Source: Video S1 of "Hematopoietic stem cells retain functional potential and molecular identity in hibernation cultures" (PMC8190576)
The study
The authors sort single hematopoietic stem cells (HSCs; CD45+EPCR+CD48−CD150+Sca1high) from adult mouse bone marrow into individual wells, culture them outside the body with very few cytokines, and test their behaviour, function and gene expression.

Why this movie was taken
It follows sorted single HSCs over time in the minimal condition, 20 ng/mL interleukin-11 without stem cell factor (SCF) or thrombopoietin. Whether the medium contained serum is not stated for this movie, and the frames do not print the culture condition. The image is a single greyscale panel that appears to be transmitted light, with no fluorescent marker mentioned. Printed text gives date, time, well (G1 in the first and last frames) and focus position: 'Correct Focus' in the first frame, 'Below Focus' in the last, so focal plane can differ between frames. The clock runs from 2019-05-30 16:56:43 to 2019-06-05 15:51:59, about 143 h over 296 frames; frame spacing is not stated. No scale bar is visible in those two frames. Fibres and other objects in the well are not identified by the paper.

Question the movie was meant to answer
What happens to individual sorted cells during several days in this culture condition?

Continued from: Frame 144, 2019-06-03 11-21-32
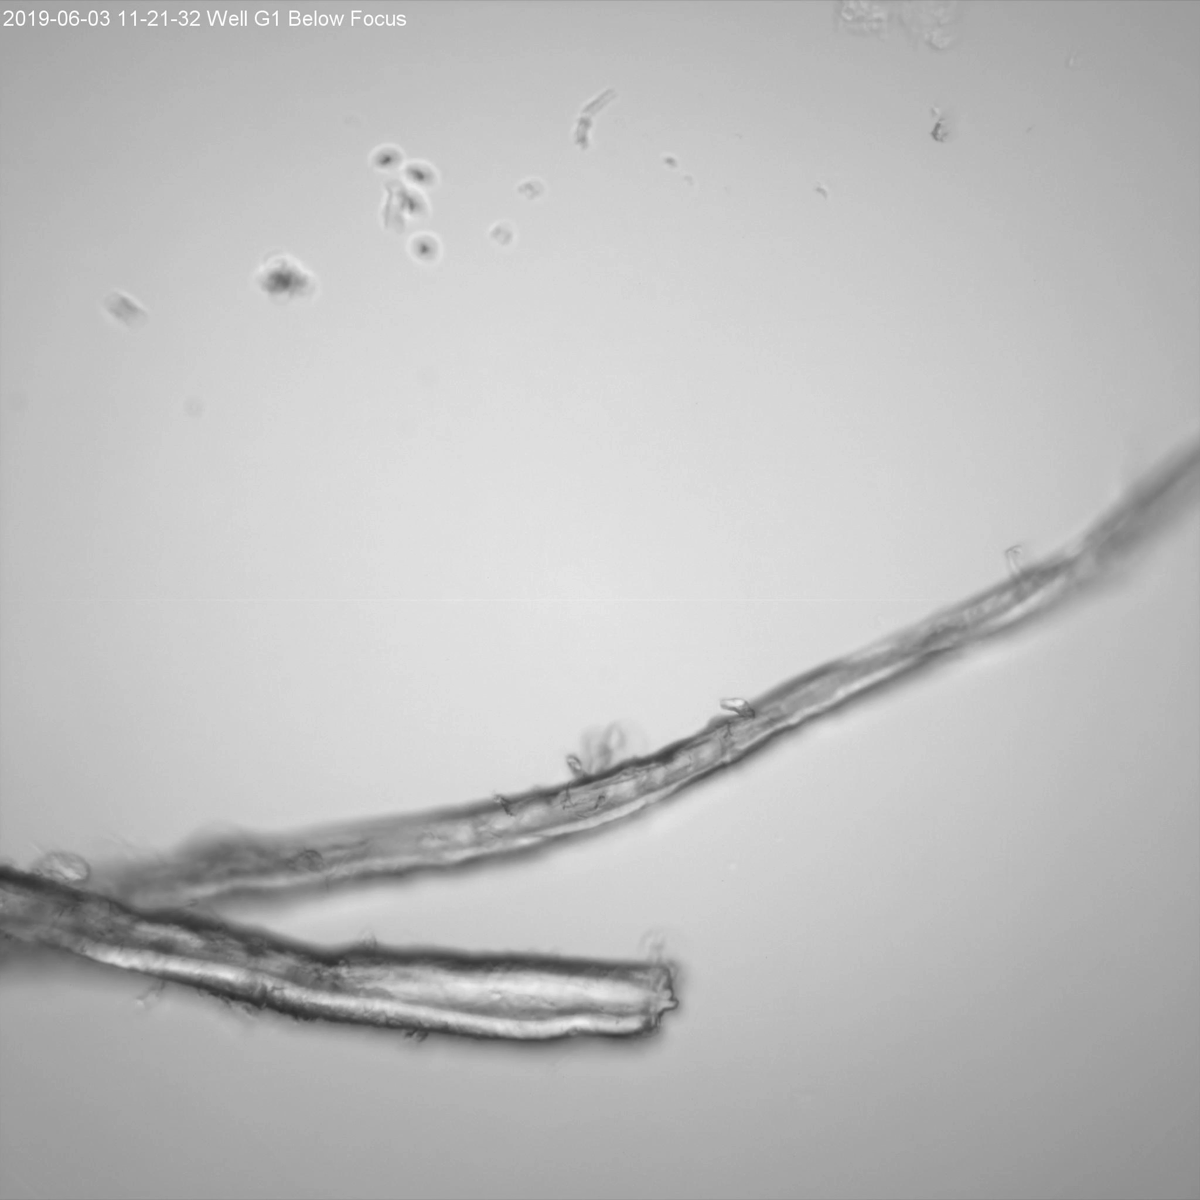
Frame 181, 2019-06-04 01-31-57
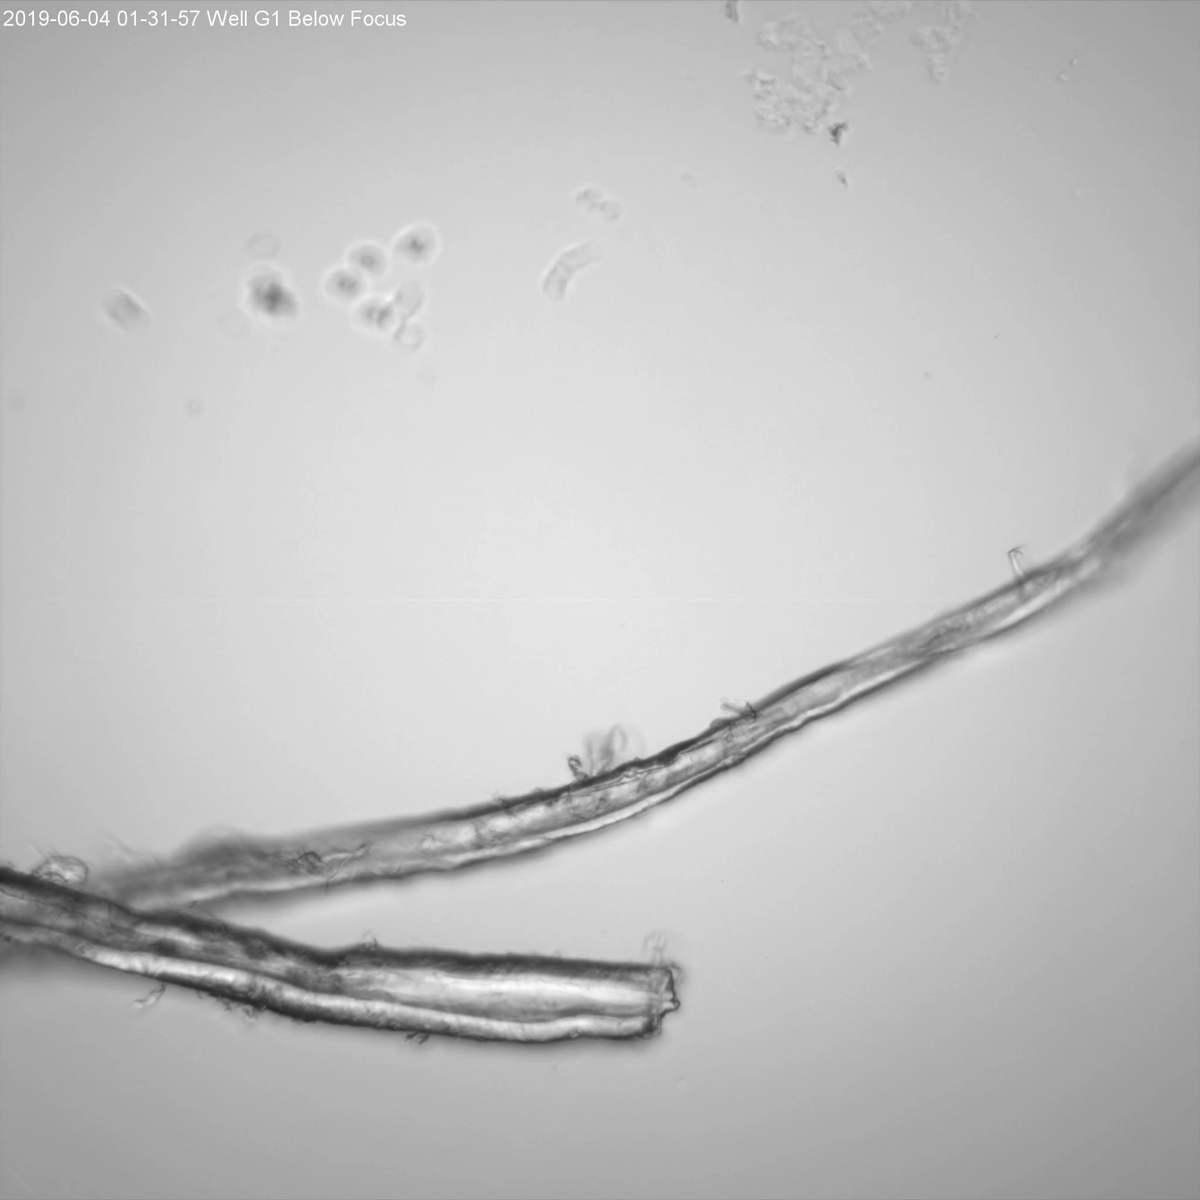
The clone stays at four cells for these 14 h, with no division or death. Four separate round bodies in a row at clock 14:55 on 3 June confirm the fourth cell that was partly hidden by the small fibre, and four remain countable afterwards. The younger sisters are only about 15–18 h old and the older pair 24–27 h, so after parental cycles of 35 h or more a quiet interval is expected. They are probably in G1 or S, but phase cannot be seen. Their larger, paler look now is probably focus rather than growth, because nearby debris changed too.

The cells regroup from a row to a compact cluster to two pairs, yet stay within a few cell diameters. This could be weak crawling and loose contact, but the small fibre shifts with them, so passive drift may contribute.

The large fibres have caused no visible cell loss or microbial overgrowth so far. The paler bodies stay few and distinct from the four cells, supporting particles rather than new daughters.

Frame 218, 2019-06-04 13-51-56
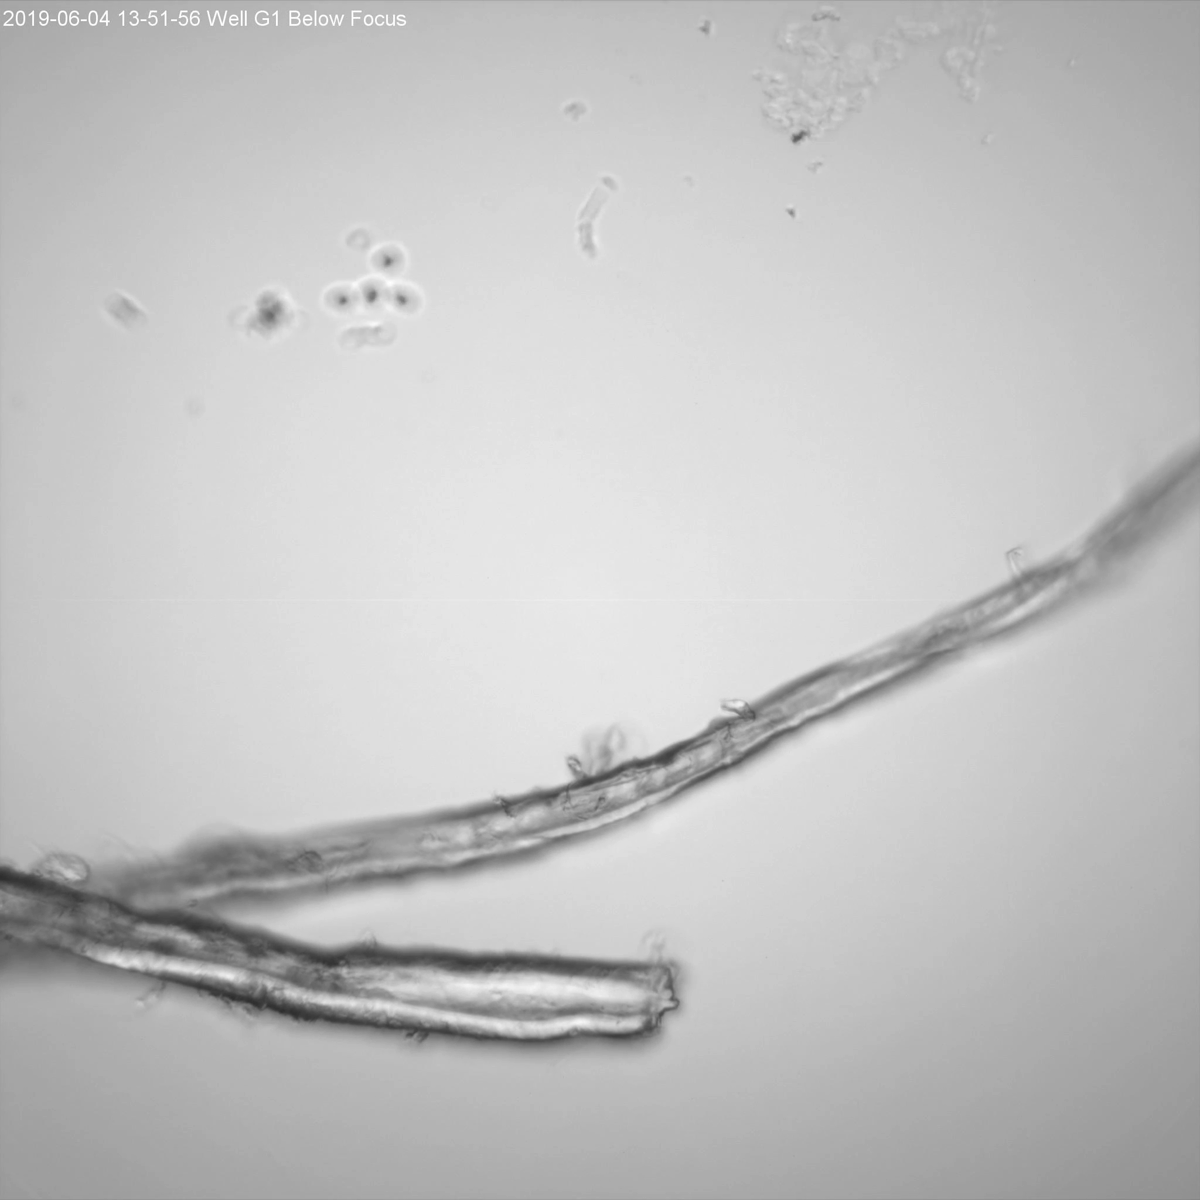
The clone stays at four living cells for another 12 h, with no division or death. Four dark-centred, smooth-rimmed cells can be counted at 05:31 and at each later check. A possible fifth body at 03:32 is best explained by the small fibre or a particle lying among them, because a true daughter should have persisted.

The older sisters are now about 38 h old, just past the 36–37 h at which their parent divided, while the younger pair is only about 30 h old. A second round is therefore only just due, and this gap does not indicate arrest. Slow growth through G1 under weak cytokine drive is probable.

The cells rearrange from row to column to loose group within hours, yet remain neighbours. One broadens at 11:51, but all four are compact again by 13:51, so this was probably a cortical shape change or tilt rather than mitosis. Loose debris moves too, so crawling cannot be separated from drift. About 26 h after the large fibres appeared, no microbial overgrowth is visible.

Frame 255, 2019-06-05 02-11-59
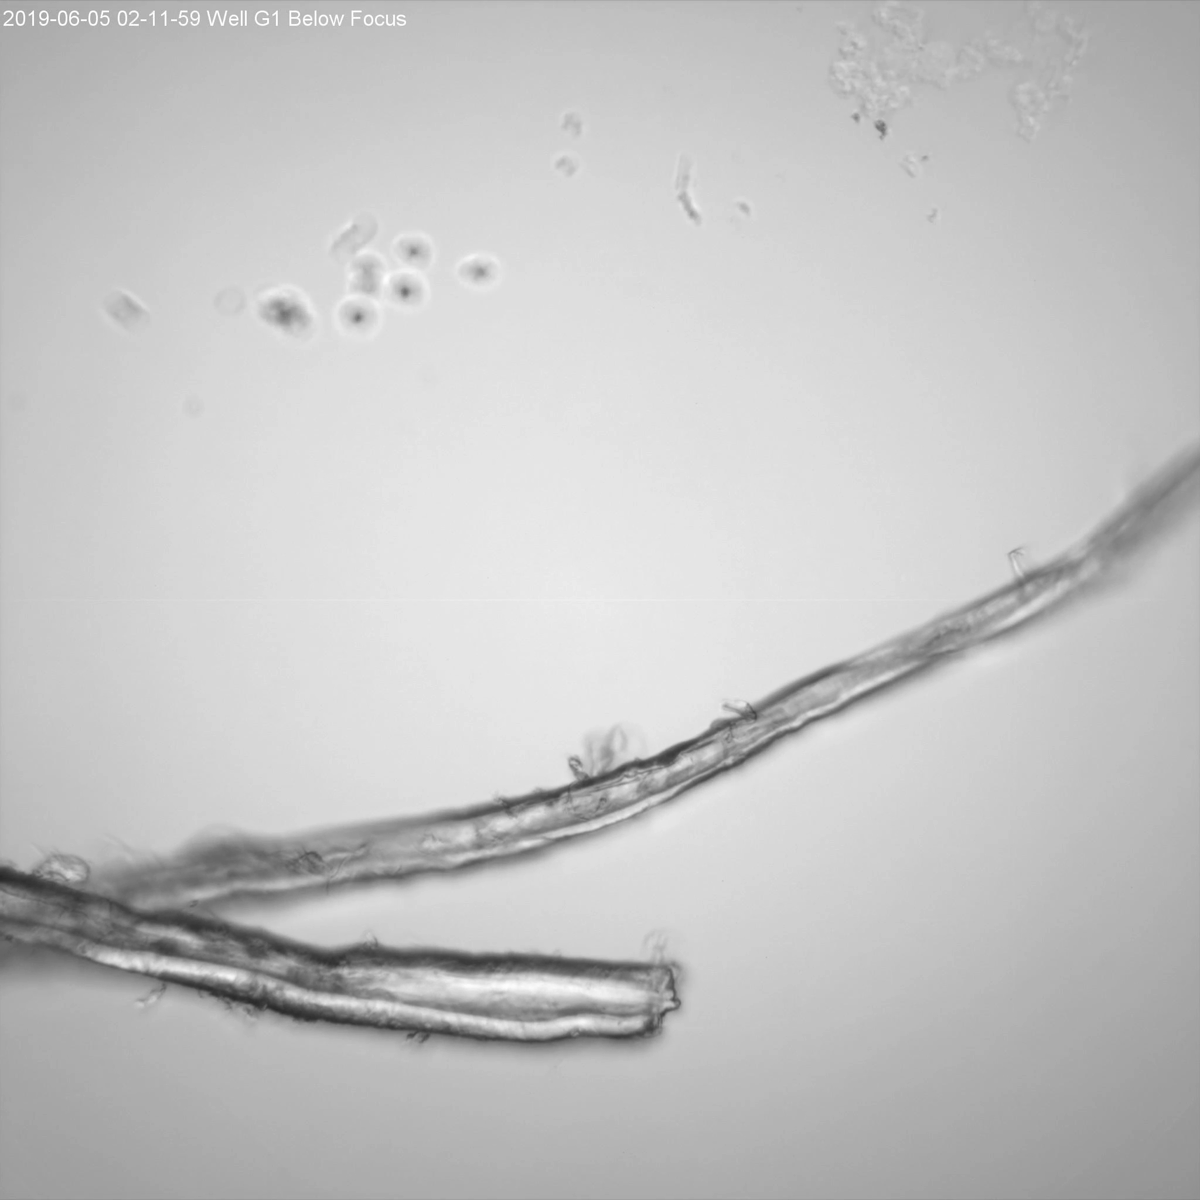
The clone has begun its third round of division, going from four cells to five between clock 14:12 and 14:32 on 4 June. Two small, overlapping cells appear within a group that held four a moment before, and five round bodies can be counted at each later check, so this gain lasts, unlike the doubtful fifth body at 03:32. If the mother was one of the older sisters, her cycle lasted about 38 h, close to her parent's 36–37 h. If she was one of the younger pair, it lasted only about 30 h. The regrouping leaves her identity unproven, but either way growth and DNA replication continue.

A second mother is probably dividing as the interval ends. All five cells are compact at 01:12 on 5 June, then one becomes elongated with two dark zones by 01:32 and keeps that barrel shape at 01:52 and 02:11. It is well clear of the small fibre at 01:52, which makes overlap with it an unlikely explanation. The cell is probably in late mitosis, or has just been cleaved with its daughters still joined, so I count it as one until they separate.

No cell has visibly broken up. The staggered timing probably reflects different G1 lengths and does not show whether any remain stem cells.

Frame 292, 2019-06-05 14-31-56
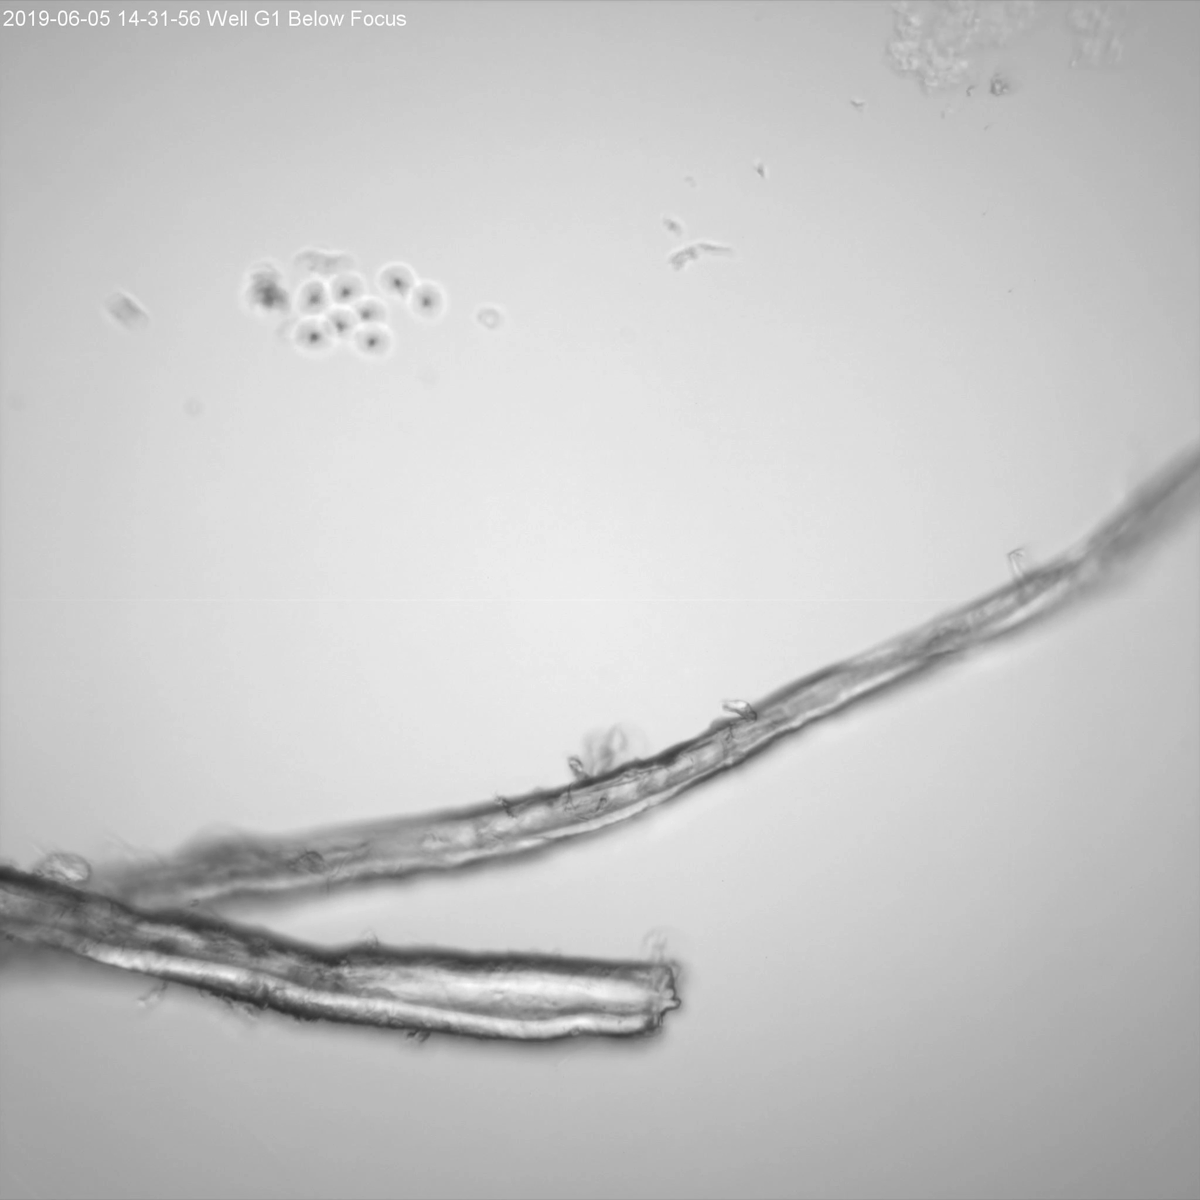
The clone completes its third round of division, going from five cells to eight, which matches one founder dividing 1-2-4-8. Three mothers divide one after another on 5 June. The barrel-shaped cell has become two separate cells by clock 02:32, giving six. Another elongated, two-zoned cell at 03:32 is followed by seven cells at 03:52, and a third, with two parallel dark bands at 05:52, is followed by eight at 06:12. Elongation with two separated zones just before each gain is what late mitosis would look like, although chromosomes are not labelled. A cell partly hidden by the small fibre explains why only seven are clear at 08:11, and all eight are separate again through 14:31.

The last division came about 16 h after the first of this round. These three mothers were about 42–46 h old if born in the younger pair, or 50–54 h if in the older one, so cycling is neither clearly speeding up nor exhausting. Whichever cell divided first, her own sister must be among these three and so followed her by roughly 12 h or more. That gap probably reflects variable G1 length.

No cell visibly breaks up, so survival appears complete so far. The cells stay clustered, by weak adhesion or shared drift. Division alone cannot show whether stem-cell function was kept.

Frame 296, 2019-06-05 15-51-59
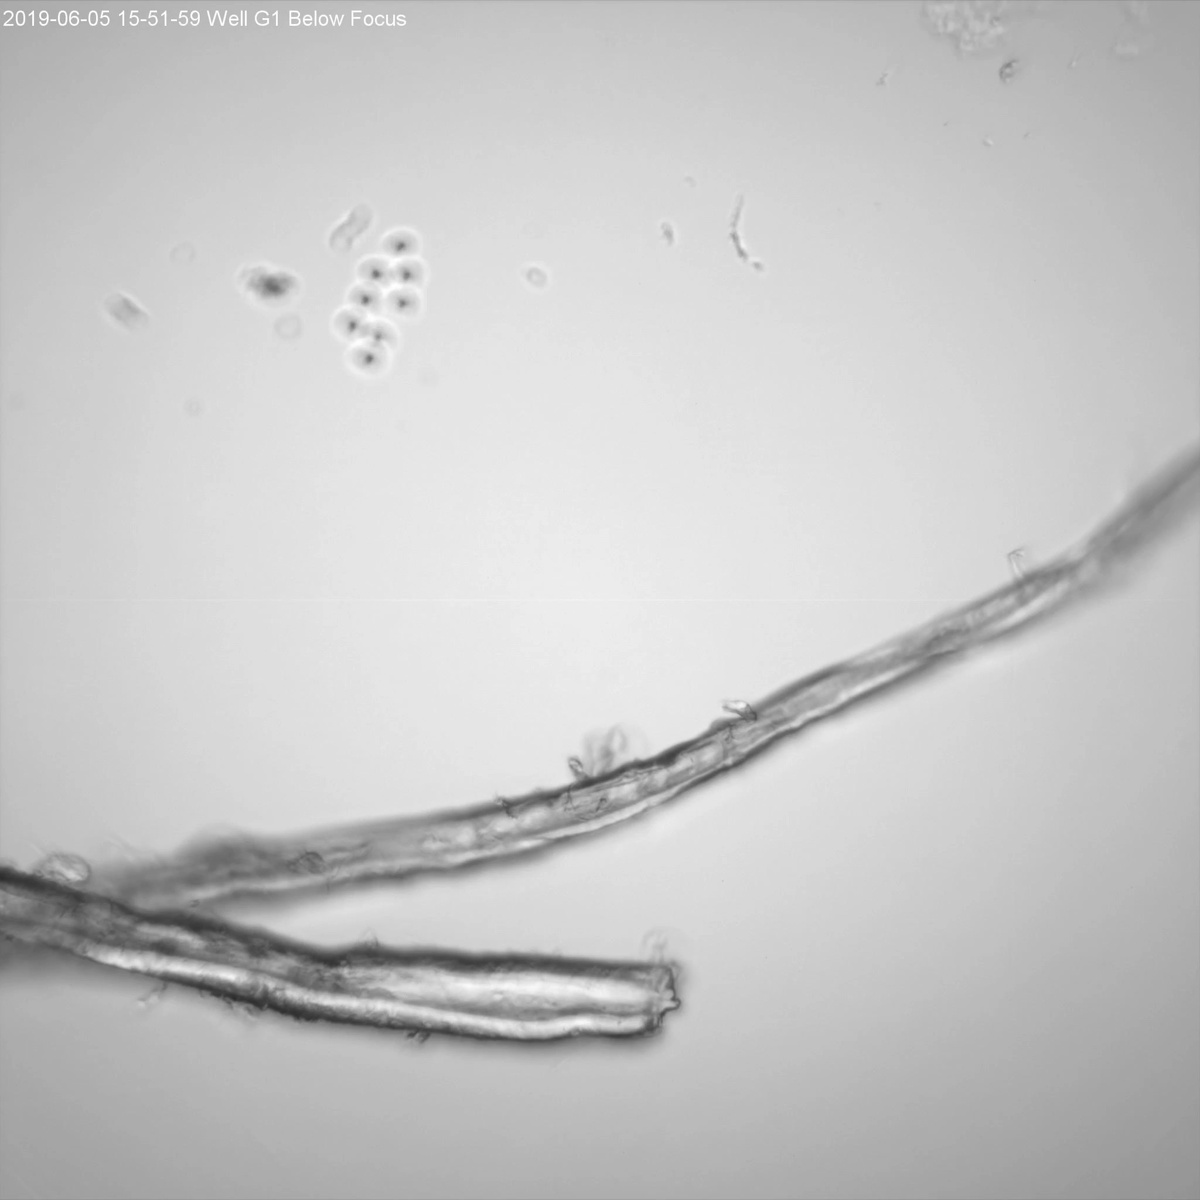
The clone ends the movie with eight living cells. All eight can be counted throughout these 80 min, with no division, blebbing or fragmentation. None was due to divide: the first-born pair of this generation is only about 25 h old, and no earlier cycle was shorter than about 30 h. The pale rings nearby lack the cells' dark centres and are probably particles.

The cells swap neighbours within tens of minutes, going from a loose cluster to a compact double column, while the large fibres stay still. Because spacing between individual cells changes, weak crawling and reversible adhesion are plausible, but the small fibre beside them turns too, so fluid movement may contribute.

Over about 143 h, one HSC survived, left quiescence some time before its first division at about 42 h, and its descendants completed three rounds without visible loss. In other work with IL-11 but no SCF or thrombopoietin, only 20–40% of such cells survived a week and about 99% never divided (PMC8571517). This clone is therefore a rare escape from quiescence, or else had more drive, perhaps from serum or from priming before sorting, and it should not be taken as the usual effect of IL-11. Whether any of the eight remain stem cells would need marker analysis or transplantation.

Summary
A hematopoietic stem cell leaves quiescence only if cytokine signals keep it alive and drive its growth and DNA replication. IL-11 signals through gp130, mainly to STAT3, and is usually considered a supporting cytokine. Here one founder, visible from about 2.5 h, changed shape repeatedly but stayed single until it divided at about 42 h (1 June, 10:56–11:31).

Its two daughters also changed shape, rounded up, and divided about 8 h apart (2–3 June, 23:33–00:08, and 3 June, 07:48–08:24), giving four cells by 87.5 h. A fifth cell appeared at about 117.5 h (4 June, 14:12–14:32). Three more divisions on 5 June gave six cells by 02:32, seven by 03:52 and eight by 06:12, or about 133 h. Eight remained at 143 h, with no visible fragmentation. Cycles lasted about 36–46 h in the daughters and between 30 and 54 h in the next generation, where exact pedigrees were lost. Quiet intervals were slow cycling rather than arrest. The cells stayed together through repeated regrouping, by weak adhesion, crawling or shared drift. Large fibres present from 3 June, 11:21 caused no visible cell loss.

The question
The movie answers this for one well. The sorted cell survived, left quiescence and gave three slow rounds of division, 1-2-4-8, without visible death. The best evidence is the continuous view of the founder, the smooth rounding of each daughter just before she was replaced by a touching pair, and the elongated two-zoned cells that preceded the gains on 5 June. Chromosomes are unlabelled, and lineage became insecure once four cells clustered.

One well cannot give a rate, and this one is not typical of published work. With 20 ng/mL IL-11 and no SCF or thrombopoietin, 20–40% of single HSCs survived a week and about 99% stayed undivided (PMC8571517). The frames do not print the medium, serum is unstated and no comparison well is shown. Whether any of the eight remain stem cells cannot be seen.

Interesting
1. This HSC divided where nearly all are reported to stay single, and its first division at about 42 h matches the average of about 40 h reported with SCF plus IL-11 (PMC3672217). It may have been primed before sorting, have responded to serum factors, or have received more cytokine drive than stated. The divisions are secure, their cause is not. Filming many wells with and without SCF and serum, with a FUCCI and p27 reporter to mark G0 exit, would separate these.

2. The first two sisters divided about 8 h apart, and in the next generation the first cell to divide was followed by her own sister only about 12 h later or more, whichever pair she came from. This could reflect unequal inheritance or chance differences in G1. The offset is fairly secure, its cause is not. Tracking many sister pairs with MYC or lysosome reporters, then testing each daughter separately, would distinguish these.

3. The cells changed shape between divisions, kept close company and ended in a compact cluster. They may crawl, adhere weakly and exchange local signals, but debris in the same area drifts too, so confidence is low for everything except the shape changes. Faster imaging with inert beads, integrin blockade, and separating daughters early would test motility, adhesion and any effect on survival.

